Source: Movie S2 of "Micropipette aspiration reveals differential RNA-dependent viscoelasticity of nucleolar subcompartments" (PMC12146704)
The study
The authors put a fine glass pipette into nuclei isolated in mineral oil from stage V-VI Xenopus laevis oocytes, suck on single nucleoli at known pressures, and use the deformation to measure the material properties of the nucleolar subcompartments and test the role of RNA in them.

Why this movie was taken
It compares how the subcompartments of one nucleolus respond to steady suction (360 Pa, as given for the matching Fig. 2A). No RNase treatment is mentioned. Magenta is NPM1-RFP, labelling the granular component (GC, outer); green is FIB1-eGFP, labelling the dense fibrillar component (DFC, inner). The fibrillar centre inside the DFC is not labelled separately. The pipette wall can look faintly green from adsorbed FIB1-eGFP. Single panel, confocal fluorescence; the pipette is not labelled but appears to run vertically above the nucleolus at the bottom. The clock is min:s, from -04:44 to 12:04; what time zero marks is not stated for this movie. Frames are probably about 4 s apart (inferred). Scale bar 5 µm.

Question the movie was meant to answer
How do the two labelled subcompartments deform and move under constant suction, and at what rate over time?

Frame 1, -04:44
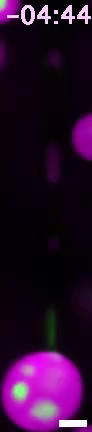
The nucleolus is probably already being aspirated as the movie opens. A narrow FIB1-marked tongue about 7–8 µm long stands inside the pipette and meets the nucleolus at a pale FIB1 patch at the mouth, so it is most likely a DFC domain drawn most of the way through. From one frame, FIB1 stuck to the glass cannot be excluded, but the signal fills the core of the bore and ends abruptly. The body outside is still nearly round, about 14 µm across, as expected for a condensate shaped by surface tension, with no membrane around it.

Stage V-VI Xenopus oocytes carry many such extrachromosomal nucleoli, and parts of neighbours are in view. Other work places rDNA transcription at the border between fibrillar centre and DFC, with processing of the nascent rRNA beginning there (PMC13743745). Assembly with ribosomal proteins follows in the NPM1-rich GC. Here the GC, marked by NPM1, forms a continuous matrix around several separate DFC domains marked by FIB1: two prominent ones deep in the body, a smaller one nearby, and a broad faint one toward the mouth, probably out of focus.

Steady suction will test whether each phase flows like a viscous liquid, stretches and stops like an elastic solid, or combines both. The weak NPM1 blobs farther up the bore are probably material from earlier aspiration.

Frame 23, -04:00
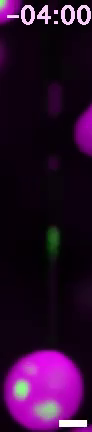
The nucleolus finishes passing a DFC domain through the pipette mouth and starts feeding GC in behind it. The FIB1 tongue lengthens from about 7.5 to 10.5 µm by -04:16, at roughly 0.1 µm/s, while the FIB1 patch at the mouth drains away. The FIB1 then leaves the mouth and accelerates to nearly 1 µm/s, its front ending more than 20 µm up the bore. A faint NPM1 strand trails it by -04:08 and reaches back to the nucleolus by -04:00, so GC is entering. Slow passage followed by sudden release is expected if DFC resists flow far more than GC and limits entry while it fills the constriction, although rising suction is not excluded.

Once free, the FIB1 mass shortens to a compact plug about 4.5 µm long, as cohesive DFC would in a wider bore. The NPM1 fragments ahead speed up with it, carried by the fluid it displaces.

The body stays nearly round and its embedded DFC domains hold their places. Brief refocusing toward its middle at about -04:04 shows at least four of them, including the broad one that was faint before. A neighbouring nucleolus, away from the mouth, becomes drawn out on one side, perhaps by contact or fusion outside the view.

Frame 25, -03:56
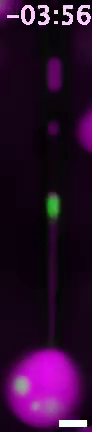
The nucleolus is now feeding GC steadily into the pipette behind its freed DFC: a thin GC strand, marked by NPM1, runs unbroken from the pole at the mouth to the FIB1-rich plug. Pale overlap and a faint NPM1 rim at the plug's leading end fit a thin GC coat.

The plug advances about 3 µm every 2 s, far faster than it crept while in the mouth, and the strand lengthens with it without breaking. That suggests GC flows like a viscous liquid, with fresh material feeding the strand, although simple stretching is not excluded. The farthest NPM1 fragment moves more slowly, perhaps because the bore widens.

The focal plane has shifted toward the pipette, so the stronger strand and plug signals, softer nucleolar edge and dimmer DFC domains do not show changed composition or volume. The domains still inside the body hold their positions.

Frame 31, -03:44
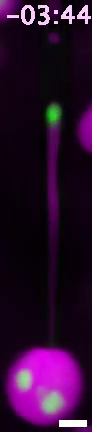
The nucleolus is now feeding GC into the pipette. Its NPM1-marked strand lengthens by about 15 µm in 12 s and also widens and brightens behind the plug, reaching nearly the plug's width. A fixed amount of material stretched that far should thin, so this supports viscous inflow over simple stretching. The strand stays thin at the mouth, probably because it follows a tapered bore. The amount drawn in is still small, so the body shows no clear shrinkage, though its pole flattens against the mouth.

The FIB1-rich plug slows slightly, from about 3 to 2.3 µm per 2 s, but the small detached NPM1 fragment ahead keeps nearly the same distance from it. The slowing is therefore probably set by the widening bore or fluid flow, with little elastic pull from the strand. The plug becomes shorter and rounder without smearing, as expected for cohesive DFC carried by GC.

DFC domains in the body look sharper, mainly through refocusing; their roughly 1 µm shift toward the mouth may be early drag or rotation.

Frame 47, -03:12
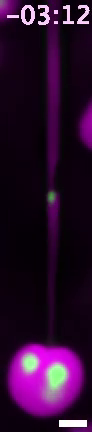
The nucleolus is now sending a DFC domain into the pipette inside its flowing GC. The small FIB1 domain drifts about 5 µm to the mouth, then disappears from the body as a narrow FIB1 streak about 3 µm long appears just inside; these are almost certainly the same domain. It travels some 20 µm in 10 s, becoming shorter and more compact, as cohesive DFC might after being squeezed through the mouth. This strengthens the idea that the first plug came from this nucleolus.

That plug holds about 1.1 µm/s until -03:28, with no sign of an elastic stop, then slows sharply as the small domain passes the mouth. Perhaps the domain briefly obstructs GC inflow, which could also explain the narrowed GC just ahead of it at the end.

The two larger domains move 3–5 µm mouthward, so GC flow reaches deep into the body. The body shortens slightly and its pole dimples around the mouth. The pale tail on one domain may be stretched DFC or another domain entering focus.

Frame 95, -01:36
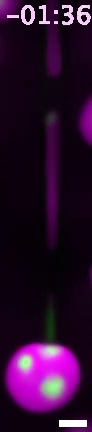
A large DFC domain has plugged the pipette mouth, and inflow is now limited by how fast that domain can deform. It seats at about -03:06, when the small DFC domain ahead slows abruptly, and a FIB1 tongue appears in the bore within seconds. The tongue lengthens from about 3 µm at -02:56 to 6 µm, so this is DFC entering rather than protein stuck to glass. It creeps forward at roughly 0.04 µm/s without a clear stop, suggesting DFC that flows but is probably far more viscous than GC. The FIB1 mass outside looks somewhat smaller, but the detached GC strand dims over the same time, so part of this is drift in focus. A change in suction is not excluded.

Cut off from supply, the GC strand thins and separates from the nucleolus, and it also breaks just ahead of the small DFC domain. That domain slows about tenfold once the mouth is blocked. The strand's rear end retracts faster than its front advances, as surface tension would produce.

With little GC leaving, the other DFC domains nearly stop drifting, and the nucleolus rounds up, losing its dimple. The earlier "tail" was a separate domain, now distinct deeper in the body.

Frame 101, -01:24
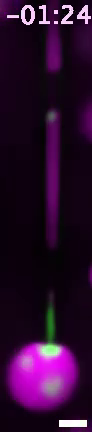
The DFC domain is still blocking the pipette mouth, and the nucleolus barely moves over these 12 s. The FIB1 tongue advances by at most about 0.5 µm, in line with the slow creep seen before. Most brightness changes come from the focal plane leaving the pipette and returning, so they do not show DFC dissolving, reforming or gaining FIB1.

The refocused view shows a compact domain, roughly 4 µm wide, flattened against the mouth and continuous with a tongue only about 1 µm wide. This supports DFC squeezing through a constriction as one cohesive mass, most of which is still outside. A faint NPM1 tip on the tongue suggests a small GC cap ahead of the DFC.

The other domains dim together as focus returns to the pipette, so they lie at a different depth. The detached GC strand and its small DFC domain are almost stationary, fitting a blocked inlet.

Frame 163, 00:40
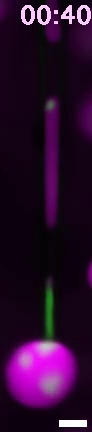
The DFC domain is still creeping into the pipette and draining its reservoir at the mouth. Its FIB1 tongue lengthens from about 7 to 10 µm over two minutes, near 0.02 µm/s, advancing through time zero without a stop and, if anything, quickening slightly in the second minute. This strengthens the case for very slow viscous flow over an elastic limit, since GC earlier moved at about 1 µm/s, although suction may differ between those phases.

The compact FIB1 mass outside the mouth shrinks and fades by roughly a third while the FIB1 in the tongue rises. The embedded domains and the detached GC strand keep their brightness, so focus has hardly changed and this is real transfer of DFC from outside to inside.

The other domains and the round GC body barely change, because the plug still blocks GC entry. Ahead, the detached GC strand shortens by 1–1.5 µm as its rear catches up with its front, and the FIB1-free GC cap on the tongue also shortens; surface tension or a widening bore could drive both.

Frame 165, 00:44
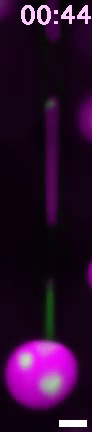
The nucleolus does not visibly deform over these 4 s, and the DFC tongue still occupies the pipette mouth. At the recent creep rate of about 0.02 µm/s it would advance only about 0.1 µm, too little to see here, so its steady tip does not show an elastic stop. The detached GC strand and its small DFC domain also hold position.

The focal plane has moved from the pipette back toward the middle of the nucleolus: the two embedded DFC domains sharpen and brighten while the tongue, the mouth patch and the GC strand dim together. FIB1 is therefore not being redistributed between them. The mouth patch fades far faster in these 4 s than such slow creep could drain it, unlike its gradual loss over the previous two minutes, when the embedded domains stayed equally bright.

The refocused domains remain compact and separate within rounded GC, as expected if the blocked mouth leaves little internal flow to drag or stretch them.

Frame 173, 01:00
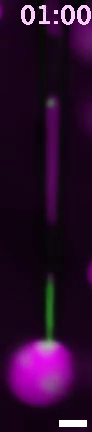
The DFC domain at the mouth still holds a reservoir outside the pipette and keeps feeding its tongue. As focus returns to the pipette, a FIB1-rich cap about 4 µm wide brightens again, seated against the mouth and continuous with the tongue. It recovers only to about its 00:40 level, well below that at -01:24, so only the dip at 00:44 was focus and the slower loss before it was DFC draining inward.

The tongue tip gains about 0.6–1.1 µm in 16 s. That is faster than the recent 0.02 µm/s, but part of it may be refocusing, so quickening entry is only suggested. The tongue is narrowest at the mouth and slightly wider ahead, as expected if cohesive DFC is limited by the constriction.

The embedded domains dim and the GC outline looks smaller because the focal plane has left the nucleolus's middle, not because material was lost. The detached GC strand and its small DFC domain stay nearly still, so the inlet remains blocked.

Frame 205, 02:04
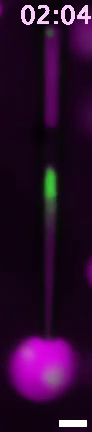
The large DFC domain finishes squeezing through the mouth and the blockage clears, so GC again flows into the pipette. The FIB1 cap outside the mouth shrinks steadily and is gone by about 01:54, and FIB1 now sits entirely inside the bore, with an NPM1 strand running back to the nucleolus.

The tip advances at about 0.08, then 0.14 µm/s while the cap dwindles, then about 0.4, and finally about 1 µm/s, matching the earlier GC inflow and the earlier release of DFC at the start. Acceleration as DFC leaves the constriction supports DFC being much more viscous than GC, though a pressure change is not excluded. A pale FIB1–NPM1 zone behind the plug probably marks a thinning DFC tail sheathed by incoming GC.

Once free, the bright part of the DFC shortens from about 10 to 6 µm and widens, consistent with surface tension and a wider bore. The detached strand speeds up with it, carried by the restored flow. The nucleolus dimples again, and its remaining domains shift about 1 µm mouthward.

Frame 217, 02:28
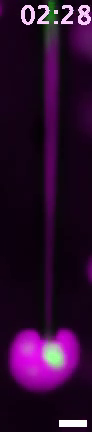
The nucleolus pours GC freely into the pipette again, and this flow carries another large DFC domain up to the mouth. The FIB1 plug ahead holds about 1.2–1.6 µm/s until its front leaves view, with no sign of an elastic stop. The NPM1 strand behind it lengthens without breaking and fills out in the wider bore, supporting continued viscous GC inflow. The plug stays about 6–7 µm long, and its pale FIB1–NPM1 tail travels with it, as expected for cohesive DFC carried by GC. It gains on the detached strand ahead, perhaps because the bore widens.

Inside the body, the large domain moves nearly 4 µm mouthward, accelerating to about 0.4 µm/s as it approaches the inlet, where converging GC flow should be fastest. Its brightening probably reflects movement into focus. The off-axis domain barely moves. The GC now bulges around the pipette tip, deepening the dimple.

In the last few seconds the domain touches the mouth and the tail of the plug ahead slows to about 0.3 µm/s, so it is probably beginning to block the inlet, although no FIB1 tongue is yet clear in the bore.

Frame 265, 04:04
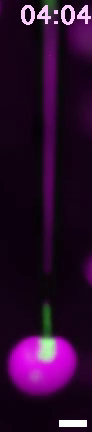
A second large DFC domain has blocked the pipette mouth, the second to seat in view, repeating the earlier cycle: GC flows freely, a stiffer or more viscous DFC domain arrives, and inflow collapses. The domain seats by about 02:30, swings into line with the pipette and changes from a rounded mass to a flat-topped column. Its FIB1 tongue is about 2.5 µm long within seconds and 4.6 µm by 03:16, growing near 0.04 µm/s, but gains only about 1.2 µm more by 04:04, near 0.025 µm/s. This decline could reflect viscoelastic entry, with quick deformation followed by slow flow, or rising drag in the bore. The first domain also crept slowly before getting through, so slowing here need not mean an elastic stop.

The GC strand, starved of supply, thins and parts just ahead of the tongue by about 03:00, leaving a faint NPM1 cap. Its rear end recoils quickly, then slowly, probably driven by surface tension. The plug ahead nearly stops. With little GC leaving, the nucleolus loses its dimple and rounds up, while its remaining DFC domains barely move.

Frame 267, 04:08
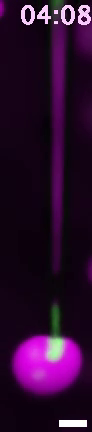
The second large DFC domain keeps the pipette mouth blocked, and aspiration makes no measurable progress over these 4 s. Its FIB1 tongue stays about 6 µm long and the gap to the detached GC strand is unchanged. At the recent creep of about 0.02 µm/s, the tongue would gain only about 0.1 µm, so this is no evidence for an elastic stop.

The visible change is mechanical: within the first 2 s the pipette shifts sideways about 0.6 µm more than the nucleolus and its neighbours, which move together. The seated end of the DFC follows the mouth while its deep end lags, so the column now leans within the GC. This fits one cohesive domain gripped at the inlet and held back by surrounding GC. The lean persists for the next 2 s, too briefly to judge relaxation.

A second embedded DFC domain becomes clearer beside the column, probably through slight rotation or refocusing rather than new FIB1 recruitment.

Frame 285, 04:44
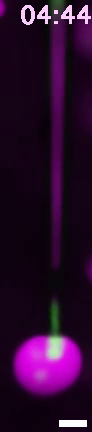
The second large DFC domain keeps the pipette mouth blocked but still creeps inward. Its FIB1 tongue gains only about 0.3–0.5 µm in 36 s, roughly 0.01 µm/s, about half the rate before 04:08. Entry is still slowing, as viscoelastic resistance or rising drag in the bore would produce, but it has not stopped. The FIB1 column outside shows no clear shortening, which fits so thin a tongue taking so little from a much wider reservoir.

The detached GC strand's rear end moves ahead by about 1 µm, at least as far as the tongue, so the gap does not close. The plug is therefore probably setting the pace, with the trapped fluid pushing the strand along.

The lean left by the pipette's sideways shift largely disappears: the DFC's deep end realigns with the mouth over about 20 s. GC probably flowed around it as it straightened, but elastic recovery within the DFC could contribute. The other DFC domains hardly move, as expected with little GC leaving.

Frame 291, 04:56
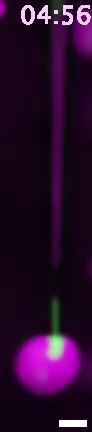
The nucleolus stays plugged by its second large DFC domain, with no clear change in shape or flow over these 12 s. The FIB1 tongue looks about 0.5 µm longer, more than creep near 0.01 µm/s would give, while the rear of the detached GC strand hardly moves. Most of that apparent gain is therefore probably refocusing.

The focal plane sweeps away from the pipette and back, so FIB1 is not moving between domains. By 04:48 two embedded domains sharpen beside and beneath the column while the column and tongue dim. By 04:56 this has reversed, and the smaller, softer GC outline is an off-centre section, not lost volume. This favours refocusing over rotation for the domain that became clearer at 04:08.

The sweep shows at least two compact DFC domains still separate from the seated one and surrounded by GC. Neither is visibly stretched or drawn mouthward, as expected while the plug restricts GC outflow.

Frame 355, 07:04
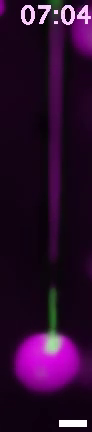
The second large DFC domain is still creeping through the pipette mouth as a continuous mass, and it still blocks GC inflow. Its FIB1 tongue lengthens by about 1.3–1.5 µm in 128 s, from roughly 6.8 to 8.2 µm. That is near 0.01 µm/s, the same as before 04:44 and no slower in the second minute than in the first, so the early decline in rate has levelled off. A steady advance this long favours slow viscous flow over an elastic stop so far, after a faster entry that could have been viscoelastic.

The column outside shortens by about 0.4–0.6 µm as its deep end moves toward the mouth, which fits DFC feeding the tongue. The tongue and the FIB1 plug far up the pipette brighten together, so this is probably refocusing rather than FIB1 enrichment.

The rear of the detached GC strand advances less than the tongue, closing the gap by about 1 µm. In a widening bore, the same displaced fluid would move it a shorter distance. The nucleolus stays round, as expected with little GC leaving.

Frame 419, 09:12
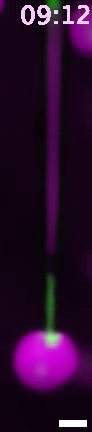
The second large DFC domain keeps creeping into the pipette, unevenly but without stopping, and still blocks GC inflow. Its FIB1 tongue lengthens by about 2 µm in 128 s, from roughly 8.2 to 10.2 µm. About 0.7 µm of that comes as a burst in the first 22 s, near 0.03 µm/s. The detached GC strand's rear moves ahead by a similar amount and the reservoir outside shortens by about 0.4 µm at the same time, so the burst is real entry, perhaps a local yielding or slip of DFC at the mouth or a change in suction. The tongue then slows again, to about 0.015 and then 0.009 µm/s.

The reservoir outside changes from a column into a shorter cap, broad against the mouth, as its deep end moves about 0.9 µm closer. That probably loses more length than so thin a tongue requires, so the DFC may also be spreading against the glass as it drains.

After the burst the strand's rear again advances less than the tongue, and their gap closes by about 1 µm overall. The GC body stays round and its deeper DFC domain barely moves, as expected with the inlet plugged.

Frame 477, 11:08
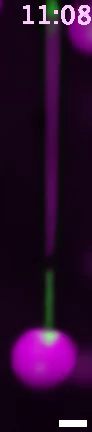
The seated DFC domain still plugs the mouth and is now barely advancing. The nucleolus and pipette drift slightly together; after allowing for that, the FIB1 tongue gains only about 0.4–0.5 µm in 116 s, near 0.004 µm/s. That is about half the rate just before 09:12, continuing the decline since the burst, and the gain comes gradually, without a jump or retreat. Rising drag in the bore or viscoelastic stiffening of the DFC could explain it, and an approach to an elastic limit is harder to dismiss. However, the earlier domain crept and then broke through, and the tongue also dims briefly at the end, making small gains uncertain.

The FIB1 cap outside keeps nearly the same depth, as expected when so little DFC leaves it. The rear of the detached GC strand stays essentially still, so the gap to the tongue narrows by about 0.5 µm. Far ahead, the pale FIB1 tail of the first plug creeps back toward the nucleolus by about 1 µm, so the column in the bore is no longer being drawn onward; relaxation of the strand or weaker suction could explain this. The GC body remains round and its deeper DFC domain holds position, consistent with blocked GC outflow.

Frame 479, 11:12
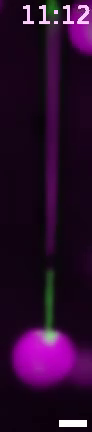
The seated DFC domain still plugs the pipette mouth, and nothing measurable enters over these 4 s. At the recent 0.004 µm/s its FIB1 tongue should gain only about 0.02 µm, so its steady tip cannot distinguish very slow creep from an elastic stop. The gap to the detached GC strand also stays the same, as expected with inflow blocked.

The focal plane probably moves slightly toward the pipette: the tongue brightens while the deeper DFC domain fades and the GC outline shrinks a little, so neither FIB1 transfer nor GC loss is implied. The tip stays within about 0.2 µm as the tongue brightens, so the dimming at 11:08 probably hid little advance. That makes the late slowing more credible.

A paler fringe now shows beside the FIB1 cap along the glass. It may be DFC spread against the pipette, as suggested at 09:12, although FIB1 adsorbed to the rim would look similar.

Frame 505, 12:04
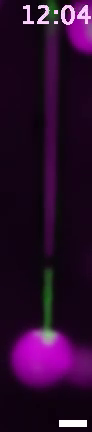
The second large DFC domain still plugs the pipette mouth when the movie ends, more than nine minutes after it seated. Its FIB1 tongue, now about 11 µm long, gains at most about 0.3 µm in 52 s, mostly in the first 20 s, and then shows no measurable advance. That is slower than the recent 0.004 µm/s, but a gain so small is hidden by refocusing, so very slow flow and an elastic stop remain unresolved. The FIB1 cap keeps its depth, and the GC body stays round, as expected with almost nothing leaving. The slightly narrower GC outline and fading deeper DFC domain fit a small focal shift.

The rear of the detached GC strand now slips back toward the tongue by about 0.5 µm, opposite to the suction. Relaxation of the strand or a weaker pull could do this, so the final standstill need not be a property of the DFC alone.

Over the whole movie, GC entered at about 1 µm/s or faster, whereas seated DFC crept at roughly 0.04 down to 0.004 µm/s before release or standstill. This points to DFC being far more resistant to flow, although the speed ratio is not a viscosity ratio in a tapered bore. The first domain broke through after about five minutes; the second may simply be larger or more firmly seated, so its slowing alone does not make DFC a solid.

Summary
The nucleolus behaves as a readily flowing GC matrix carrying separate, much more flow-resistant DFC domains. The movie opens with one DFC domain already mostly through the pipette mouth. It clears by about -04:10 and races up the bore as a compact plug, trailing an NPM1-marked GC strand. GC inflow carries a small DFC domain through by -03:12. A large domain seats at about -03:06 and nearly stops inflow. The starved GC strand separates and retracts, and the nucleolus rounds up, probably under surface tension. The domain drains inward for five minutes, clears the mouth by about 01:54 and shortens into a plug, while GC flow resumes. That flow delivers a second large domain, which seats by about 02:30 and blocks the mouth until the end at 12:04. The body loses material mainly while GC flows: its sections near mid-depth, seen during brief focus sweeps, fall from about 157 µm² (-04:02) to 126 (-01:32) and 101 (04:48), although those depths may not match exactly. The remaining DFC domains also move mainly when GC flows, so the inner phase is both GC's cargo and, at the mouth, its plug.

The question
Partly answered. GC flows in at about 1–1.6 µm/s without an elastic stop while the mouth is open (-04:00 to -03:28; 02:00 to 02:26). Embedded DFC is carried along, but once seated deforms far more slowly. The first large domain creeps at 0.04, then 0.02 µm/s (-02:56 to 00:40), then accelerates through 0.1 and 0.4 to about 1 µm/s as its reservoir empties (00:54 to 02:04). The opening domain shows the same slow passage and sudden release. The second large domain slows from about 0.04 to 0.025 µm/s (02:50 to 04:04) and 0.01 (to 07:04), jumps briefly to 0.03, then declines to 0.009 (by 09:12), 0.004 (to 11:08) and no resolvable advance by 12:04. The contrast in flow resistance is clear. Viscosities, and whether DFC eventually stops elastically, are not resolved, because taper, focal shifts and unverified pressure steadiness intervene.

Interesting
1. The second DFC domain slows about tenfold before its standstill, whereas the first broke through. The same paper's Movie S5 shows a seated DFC tongue that gains about 2.5 µm in 200 s and almost nothing in the next 200 s, so such slowing is not unique to this nucleolus. Viscoelasticity, domain size, drag in the bore or ageing could explain it; weaker suction could too, since the detached GC strand slips back at the end. Releasing suction would test for elastic recoil, and size-matched domains could be aspirated early and late.

2. The GC strand breaks just ahead of DFC at both large blockages, leaving a faint NPM1 cap. GC may wet DFC, so that rupture occurs within GC rather than at their interface. The breaks are clear; wetting is a guess. High-resolution imaging of the cap and NPM1 mutants with altered interactions could test it.

3. The freed first large DFC domain shortens from about 10 to 6 µm while trailing a pale FIB1–NPM1 zone. Surface tension could drive the shortening, and the zone could be a GC-sheathed DFC tail or local mixing. Shortening is likely real, although the wider bore contributes. In the same paper's Movie S4, a DFC ejected from the pipette shortens only over minutes, so the rapid change here probably owes much to the bore. Mixing is doubtful. Z-stacks and photobleaching of the tail, in a uniform-bore pipette, could separate these.

